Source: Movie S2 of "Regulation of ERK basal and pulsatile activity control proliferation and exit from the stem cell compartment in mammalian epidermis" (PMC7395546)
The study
The authors use live imaging of a FRET biosensor to follow ERK activity over time in single human epidermal keratinocytes and in mouse skin, and ask how it relates to stem cell state, division and differentiation.

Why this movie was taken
To look at ERK activity in cells on a surface shaped like the human epidermal-dermal junction. Primary neonatal human keratinocytes express EKAR-EVnes, a cytoplasmic ERK sensor (no nuclear signal), and were cultured for 48 hours on a collagen-coated, undulating PDMS substrate. Raised tips come from circles 150 µm in diameter, 300 µm centre to centre, with troughs between; they are not marked in the frames. Colours indicate ERK activity (FRET/CFP ratio), but no colour key is given. The cells also carry an Involucrin-mCherry differentiation reporter; whether it is displayed here is not stated. Confocal/multiphoton microscope, one image every 15 min; printed clock 00:00 to 09:00, apparently h:min. Field 507 × 507 µm; no scale bar.

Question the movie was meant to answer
How do ERK activity, its changes over time and cell movement compare between different places on the substrate?

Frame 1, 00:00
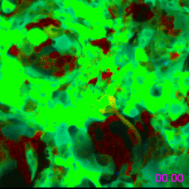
These are human epidermal keratinocytes on a substrate that mimics the folded epidermal-dermal junction. On such substrates, stem cells with high β1 integrin cluster on the raised tips, while involucrin-positive differentiated cells are commoner on slopes and bases (PMC6401207). ERK, driven by growth factor receptors and integrins and restrained by phosphatases, supports proliferation. When ERK phosphorylates EKAR-EVnes, the sensor folds and FRET rises; dephosphorylation reverses this, so the probe can follow both pulses and sustained activity. The experiment asks whether position on the relief sets a cell's ERK level, its fluctuations and its motility.

At the start, the culture is already heterogeneous. Cells with a distinct signal gather in four patches, nearest neighbours about 260–310 µm apart, so these are probably tips surrounded by trough cells. The patches are mixed, and a few similar cells lie between them. Dark round centres in many cells fit nuclei lacking the sensor. One long, branched keratinocyte, about 145 µm, stretches from a patch into the gap.

The display behaves as one ratio scale with no separate involucrin-mCherry overlay. If it follows the convention of related skin imaging (PMC4337632), the distinct cells have the higher ratio, so probably higher ERK. They are also among the dimmest, where a ratio is least reliable, and saturated areas between patches cannot be read.

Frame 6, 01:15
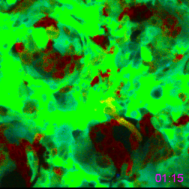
Most keratinocytes hold their signalling state while reshaping locally. The patches keep their positions and mixed composition for 75 minutes, longer than the roughly 47-minute ERK pulses of mouse epidermal cells (PMC4337632). If the distinct signal is ERK activity, it is sustained there, probably by continuing receptor or integrin input; a weak signal from cells lying outside the optical plane could look equally persistent.

Movement is mainly remodelling. A long cell at the edge of the upper-left patch shortens by roughly a third, and neighbouring lobes on the upper-right patch close the gap between them. Between patches, one cell alters its triangular outline and another breaks into small projections, as expected if actin-driven protrusion and retraction continue without much net travel. The stretched cell pulls in arms at its branched end while its other end stays on the lower patch; a dark, nucleus-like centre supports its being a whole cell.

Nearby, a small spot strengthens from about 00:30 and a second joins it. This could be local ERK activation, or a cell edge entering the optical plane. No coordinated ERK pulse is evident, though saturation could hide one.

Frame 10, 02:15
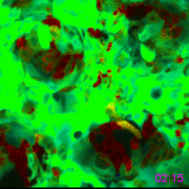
Keratinocytes inside the patches still hold their signalling state, while cells at patch edges and between them change most. All four patches keep position and mixed composition, so the distinct signal has lasted over two hours, which supports a sustained state.

Between patches, the triangular cell draws in its corners and shifts its signal-rich part roughly 25 µm, so some cells do travel. On the upper-left patch, a bright saturated cell advances about 10 µm along the rim and narrows, and the cap-like cell outside it keeps shortening. The stretched cell loses most of its remaining arms and shortens to about 120 µm, its nucleus-like centre just off the lower patch, probably through actomyosin contraction.

An angular cell beside the lower patch rounds up after 01:45, either entering mitosis or losing adhesion; no division is visible.

The spot noted earlier weakens by about half. Near the right-hand edge, two separate bodies, each already visible as a fainter patch, take on the distinct signal together between 01:45 and 02:00 and keep it to 02:15. Their fixed places fit brief ERK activation in neighbouring cells, although parts moving through the optical plane could look similar. The elongated signal-rich cell above them keeps shrinking toward the edge of the field.

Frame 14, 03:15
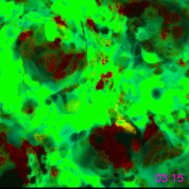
A keratinocyte beside the lower patch appears to divide. One round, dark body at 02:15 becomes two touching bodies by 02:30, which then separate and elongate along the patch edge by 03:15, as expected when daughters re-adhere. This is probably the cell that rounded up earlier, making mitosis likelier than detachment. Another cell rounds up below the upper-left patch by 03:15, and in a nearby pair of cells one loses its dark, nucleus-like centre, as would happen if its nuclear envelope broke down and sensor entered. A round cell in the gap stays single all hour, so rounding alone does not show division.

Signalling changes locally. In a broad, flat cell between patches, signal rises gradually from about 02:30 to 03:15, perhaps ERK activation, though movement into focus could look similar. The two bodies near the right-hand edge break up at 02:30 and lose the signal by 02:45, after roughly 45 minutes, a duration compatible with ERK pulses.

The patches otherwise keep their mixed signal for a third hour. The bright cell on the upper-left patch travels about 25 µm along the rim. The stretched cell's rim part shortens and its last arm thins to a strand, consistent with continued contraction.

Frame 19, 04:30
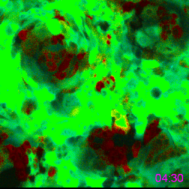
Cell division is now the main visible activity in the gaps. Below the upper-left patch, the rounded keratinocyte is a sphere at 03:30, two bodies at 03:45, and flattens by 04:00, the sequence expected of mitosis and re-adhesion. Between the two lower patches, a pair of cells probably divides in turn. The one that lost its nucleus-like centre is two bodies by 03:45; its partner keeps a dark band to 03:30, becomes uniform and round, then splits by 04:30, leaving four small cells. Loss of the dark centre fits nuclear envelope breakdown, which lets the cytoplasmic sensor in. The earlier daughters flatten against the lower patch.

The stretched cell draws its rim part in and becomes compact and upright, about 70 µm, probably by actomyosin contraction. Its core saturates and widens, which fits a thicker cell; clipped signal reports nothing about ERK.

The bright cell on the upper-left patch slides outward about 20 µm, so patch cells also travel. In the flat cell, the signal-rich area becomes smaller from 03:45, and a gap cluster breaks into a ring of spots, perhaps vesicles or a dying cell. Patch interiors hold their signalling state into a fifth hour, with no coordinated ERK wave.

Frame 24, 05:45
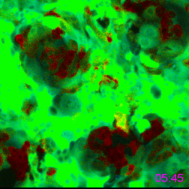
The young cells settle while rim keratinocytes keep reshaping, and the patches still show a mixed, largely sustained signalling state. In the four-cell cluster between the lower patches, each cell shows its own dark centre by 04:45 and keeps it, as expected if nuclei re-form and exclude the sensor; this strengthens the case for two divisions. Below the upper-left patch, a dark neighbour of the flat cell draws in to an oval, an early sign of mitosis or weakening adhesion.

At the lower patch's rim, a saturated wedge narrows to an oval by 05:00 and a sphere by 05:15, then becomes lobed by 05:45. A cell may be rounding by cortical contraction, but saturated cells seen through a notch between neighbours would look alike; no daughters are visible. The long cell beside it shortens.

The compact stretched cell loses its saturated core, so it has probably thinned or moved; its ERK level there was never readable.

The long-round gap cell looks two-lobed from 05:15, then oval, perhaps because another cell part comes alongside. The broken cluster loses its densest part, compatible with a dying cell or movement out of plane. In the flat cell, the signal-rich area fades from about 05:15, some three hours after it appeared, too slow for a single brief pulse.

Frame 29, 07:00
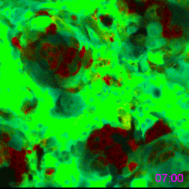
Another keratinocyte probably divides in the gap. Below the upper-left patch, the dark oval cell becomes a sphere about 19 µm across at 06:00–06:15 and two touching bodies at 06:30. At 06:45 these flatten against the neighbouring broad cell, and by 07:00 a spread, thin area with a dark centre lies in their place. Rounding, splitting and respreading within an hour fit mitosis better than fragmentation.

Also in the gap, an arched cell with a trailing process keeps its form until 06:15, then loses the process by 06:30 and gathers into a granular mass with signal densest at one end by 07:00. Actomyosin retraction probably drives this; the denser signal could be crowding rather than ERK activation. The saturated sphere at the lower rim merges with its surroundings by 06:15 without visible daughters. The gap cell that looked two-lobed is single and rounder, weakening any reading of division.

The patches keep their places, but not every cell stays put: a bright cell at the upper-right patch's rim travels about 20 µm along it. The upper-left patch's distinct area is beginning to enlarge as the patch dims, while the lower-left patch's shrinks, so sustained signalling is not perfectly fixed.

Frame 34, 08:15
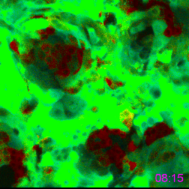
A rim keratinocyte on the lower patch, the compacted stretched cell, is contracting while its signal shifts toward that of the patch interior. From about 07:30 the change starts at the end nearest the patch and is strong by 08:15, as the cell shortens to a wedge. ERK may be rising there, perhaps through contact or integrin input. However, a small dark neighbour lay against that end until 07:30, so overlap could look the same. A second small body beside the cell breaks up after 07:45, perhaps a cell fragment.

The collapsed gap cell stays in place and becomes compact and two-lobed, with signal dense at both ends, so it has not fully lost adhesion. Another small gap spot appears at 08:00. Where the last division was seen, a daughter has probably spread into a thin cell with a nucleus-like centre.

Patch cells also move and change. The bright cell on the upper-right patch travels another 25 µm along the rim, while a rounded cell and its dark neighbour elongate. The upper-left patch grows dimmer as more of it takes the distinct signal; the lower-left patch brightens as it loses it. These opposite trends could be ERK changes, or cell layers changing height in the optical plane.

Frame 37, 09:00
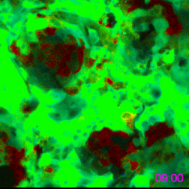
A thin, curved process beside the wedge-shaped cell at the lower patch's rim becomes more distinct and connects into the gap, about 70–80 µm long by 09:00. Its far end was already in place by 08:15 and hardly advances; mainly the stretch nearest the patch fills in. It could be a retraction fibre, a stretched cell edge or a process coming into focus, rather than an arm growing out. The wedge-shaped neighbour keeps its graded signal, strongest toward the patch.

In the gap, the two-lobed cell loses the dense signal at one end by 08:45 and keeps it at the other. The small spot of 08:00 is gone by 08:30. Both could be short-lived ERK changes or movement through focus. On the upper-right patch, a dark round cell stands out until 08:45, then blends into its neighbours without visible daughters, and the bright rim cell slides about 10 µm further.

After nine hours, the patches have kept position and mixed composition, and the lower one its balance of signals. The upper-left patch now carries about a third more distinct area than at the start, the lower-left about a third less. Position therefore goes with a broadly sustained state, but the state drifts, and dimming or brightening accompanies the drift.

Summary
Human keratinocytes on this skin-like relief carry an ERK sensor whose FRET reports the balance between kinase and phosphatases. From 00:00 to 09:00 they form four mixed patches near the expected tip spacing, so the patches are probably tips. The patches keep their places, and the lower patch its balance of signals, which fits sustained, position-linked ERK states. The states drift, however: after about 06:00 the distinct area of the upper-left patch grows by about a third while the patch dims, and that of the lower-left shrinks by about a third while it brightens.

Cells in the gaps divide. Probable mitoses, with rounding or loss of the nuclear shadow and then two bodies, are seen at 02:30, twice at 03:45, at 04:30 and at 06:30; two of them leave a lasting cluster of four cells. The stretched cell contracts from about 145 to 70 µm by 04:30, probably through actomyosin, and its signal shifts toward that of the patch from 07:30. A gap cell collapses at 06:30–07:00. Small signals come and go, the clearest in two bodies near the right-hand edge from 01:45 to 02:30, compatible with ERK pulses or passage through focus.

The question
The movie answers this partly. Cells in the patches and the gaps differ in signal throughout. The display looks like a single ratio scale, and if it follows the convention of related skin imaging (PMC4337632), the patches have the higher ERK. That fits the integrin-rich stem cells reported on tips (PMC6401207). Without the key this stays probable, and because the patches are dim, part of the difference could come from depth or a poor ratio.

Pulse rates cannot be compared. More than half of the gap area is too saturated to read, and in the readable parts brief signal changes are no commoner in gaps than in patches. Motility also shows no clear contrast: apparent motion averages 6–7 µm/h in patch interiors, rims and gaps alike, and bright cells on the two upper patches travel some 40–60 µm along the rims. Earlier imaging found more movement on bases than tips, largely stopping at confluence (PMC6401207).

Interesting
1. All the divisions I could recognise lie between or beside patches, none inside one. Prior work found no difference in proliferation between tips and bases (PMC6401207), and divisions inside dim patches may be hidden. I am fairly sure of the divisions, not of the bias. A nuclear marker with the ERK sensor would settle both, and show whether ERK pulses precede mitosis.

2. The upper-left patch dims as its signal shifts one way, and the lower-left brightens as its signal shifts the other way. Either ERK changes with cell thickness and crowding, or the ratio depends on depth. I am sure of the paired change, not its cause. Z-stacks, a non-phosphorylatable sensor and a MEK inhibitor would separate these.

3. Beside the upper-left patch, a broad, thin area grows to roughly 80 µm across and shows two dark centres at 09:00. It probably includes a large flat cell and at least one spread daughter of the 06:30 division. I am moderately sure. Membrane and nuclear labels would identify the cells and show how daughters share the space.

